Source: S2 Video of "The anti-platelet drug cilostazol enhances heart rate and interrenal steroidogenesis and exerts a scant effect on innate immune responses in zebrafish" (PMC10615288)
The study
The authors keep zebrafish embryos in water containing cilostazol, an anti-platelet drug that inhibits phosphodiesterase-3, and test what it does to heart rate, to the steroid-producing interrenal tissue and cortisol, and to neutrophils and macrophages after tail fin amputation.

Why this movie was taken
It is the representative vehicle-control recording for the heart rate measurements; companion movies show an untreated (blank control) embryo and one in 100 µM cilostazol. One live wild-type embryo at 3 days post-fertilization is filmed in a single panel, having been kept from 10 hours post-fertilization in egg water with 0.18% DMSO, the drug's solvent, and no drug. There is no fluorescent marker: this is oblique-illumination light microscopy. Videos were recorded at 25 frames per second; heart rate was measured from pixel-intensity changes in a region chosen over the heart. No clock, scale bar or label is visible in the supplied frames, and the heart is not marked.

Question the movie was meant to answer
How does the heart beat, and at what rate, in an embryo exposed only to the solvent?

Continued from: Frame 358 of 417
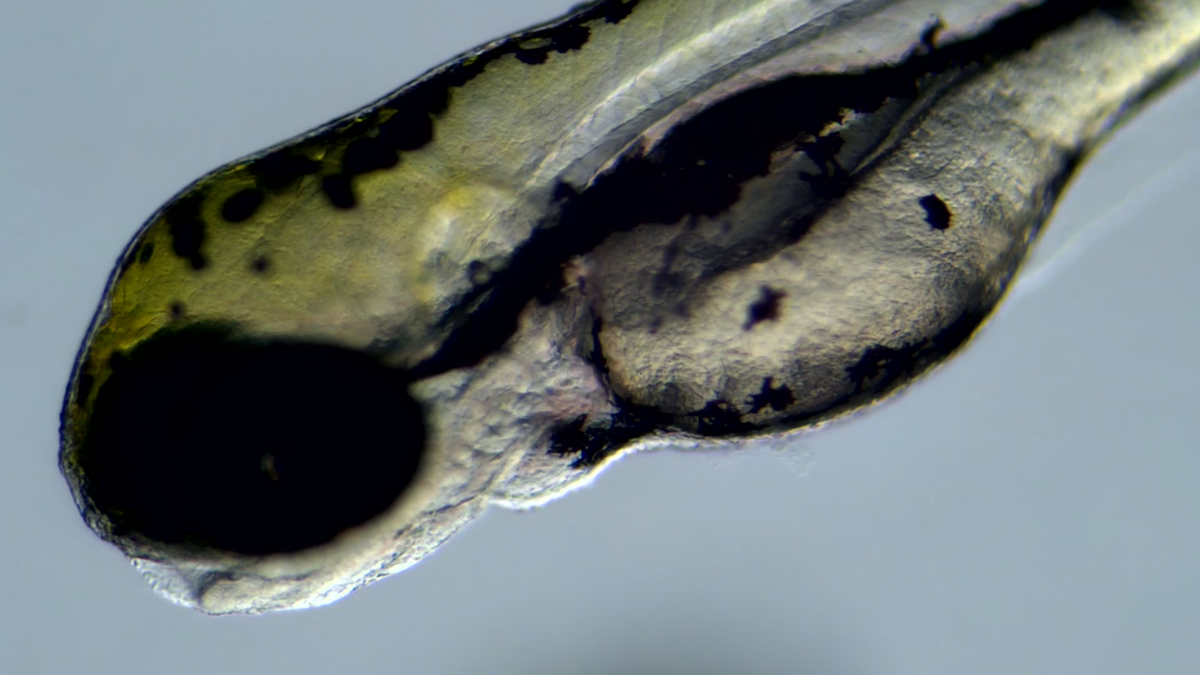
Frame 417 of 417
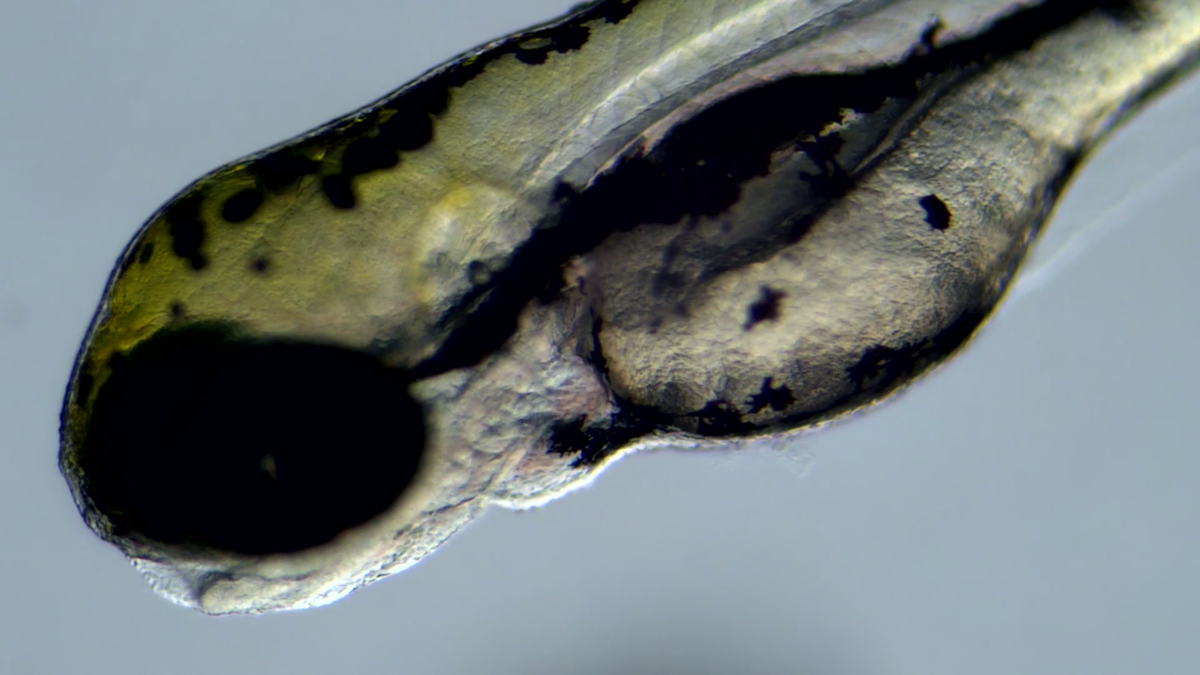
The ventricle is partway through ejection as the atrium refills, and the pump is still beating one to one at the end of the recording, about 16.6 s in. In this last beat the atrial haemoglobin tint weakens before the ventricle reddens, beginning beside the yolk, as in the frame 358 state, supporting my reading of that moment as early atrial contraction. The ventricle then fills within one 40 ms step, and over the final 80 ms it loses more than half its tint while the patch in front of it, probably the outflow tract, reddens. Meanwhile the atrium reddens from its yolk side, so venous blood probably enters relaxed atrial muscle during ventricular systole.

Six frames earlier the atrium was similarly full, but the ventricle was slightly emptier, which suggests a cycle of slightly over 240 ms. Ten more beats have passed since frame 358, at about 247 per minute with a frame rate of 25 per second assumed. The pacemaker appears steady in solvent, with no pericardial swelling and no dropped beat, and DMSO's own effect needs the untreated embryo.

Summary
This 3-day embryo's heart is a two-chambered pump: venous blood enters the atrium against the yolk, passes to the ventricle in front of the ventral melanophores, and leaves toward the gills. Haemoglobin in red cells reveals the filling; walls and valves stay unseen, so the chamber identities are inferred from position and order. From 0 to 0.16 s (frames 1 to 5) the ventricle empties and the atrium fills; by frame 7 the blood has moved forward again. The exchange recurs in every cycle to frame 417 (16.6 s), with 68 ventricular fills and no pause or missed beat. Averaged over these beats, the atrium pales beside the yolk about 25 to 30 ms before it pales at its front, the ventricle then fills in about 35 ms, stays full briefly, and empties in about 65 ms while a weaker tint appears in front of it, probably in the outflow tract. That order points to forward flow and fits a contraction started at the venous pole, where zebrafish pacemaker cells lie (PMC3473062). The pericardium never swells, and I see no sign of pump failure.

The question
The movie answers this clearly for rhythm and, if its clock is right, for rate. In solvent alone, atrium and ventricle alternate one to one at about 247 beats per minute, a period near 243 ms, falling only from about 248 to 246 over the recording. Beat timing scatters by about 11 ms, much of which probably comes from 40 ms sampling. The figure depends on the file keeping 25 true frames per second. Counted the same way, the untreated companion embryo beats at about 207 per minute and the one in 100 µM cilostazol at about 343. With one embryo each, unknown temperatures and an assumed frame rate, these differences cannot be credited to DMSO or the drug, though the direction with cilostazol fits raised cAMP. In another study the heart slowed at 3 and 4% DMSO (PMC12360551), far above the 0.18% used here.

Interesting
1. The rate exceeds the 171 ± 6 beats per minute reported at 72 hours and 27 °C (PMC13262856). Warming is plausible, since that study saw about 20% difference between 27 and 28 °C; stress is another possibility. Isolated missing frames are unlikely, because the beat spacing shows no jumps, but a uniformly wrong frame rate would not show. I am sure of about six frames per cycle, less of absolute time. Timestamped, faster filming with controlled bath temperature would settle it.

2. The atrium reddens before the ventricle has emptied, reaching half its refill about 35 ms before the ventricle is half empty. The yolk side fills first, which favours venous inflow, perhaps helped by the ventricle pulling on the canal; backflow should redden the canal side first. Reversing flow is known at the canal on the second and third days (PMC2773122), so some leak remains possible. High-speed imaging of labelled red cells and myocardium could track direction. Because the two tints change oppositely, a measuring region covering both could also weaken the signal.

3. The embryo makes no obvious eye or trunk movement of its own. In the first few seconds its whole body rocks by less than 1% of the eye's length and then settles, together with an out-of-focus line beside it and at a slower rate than the heart, so the dish was probably settling. The embryo may be anaesthetised, restrained or simply resting; I cannot tell which. In one study of 2- to 3-day embryos, tricaine made no significant difference to heart rate after about 2.5 hours (PMC13498993), so anaesthesia need not have changed it, but comparing embryos with and without it under these conditions would test this.

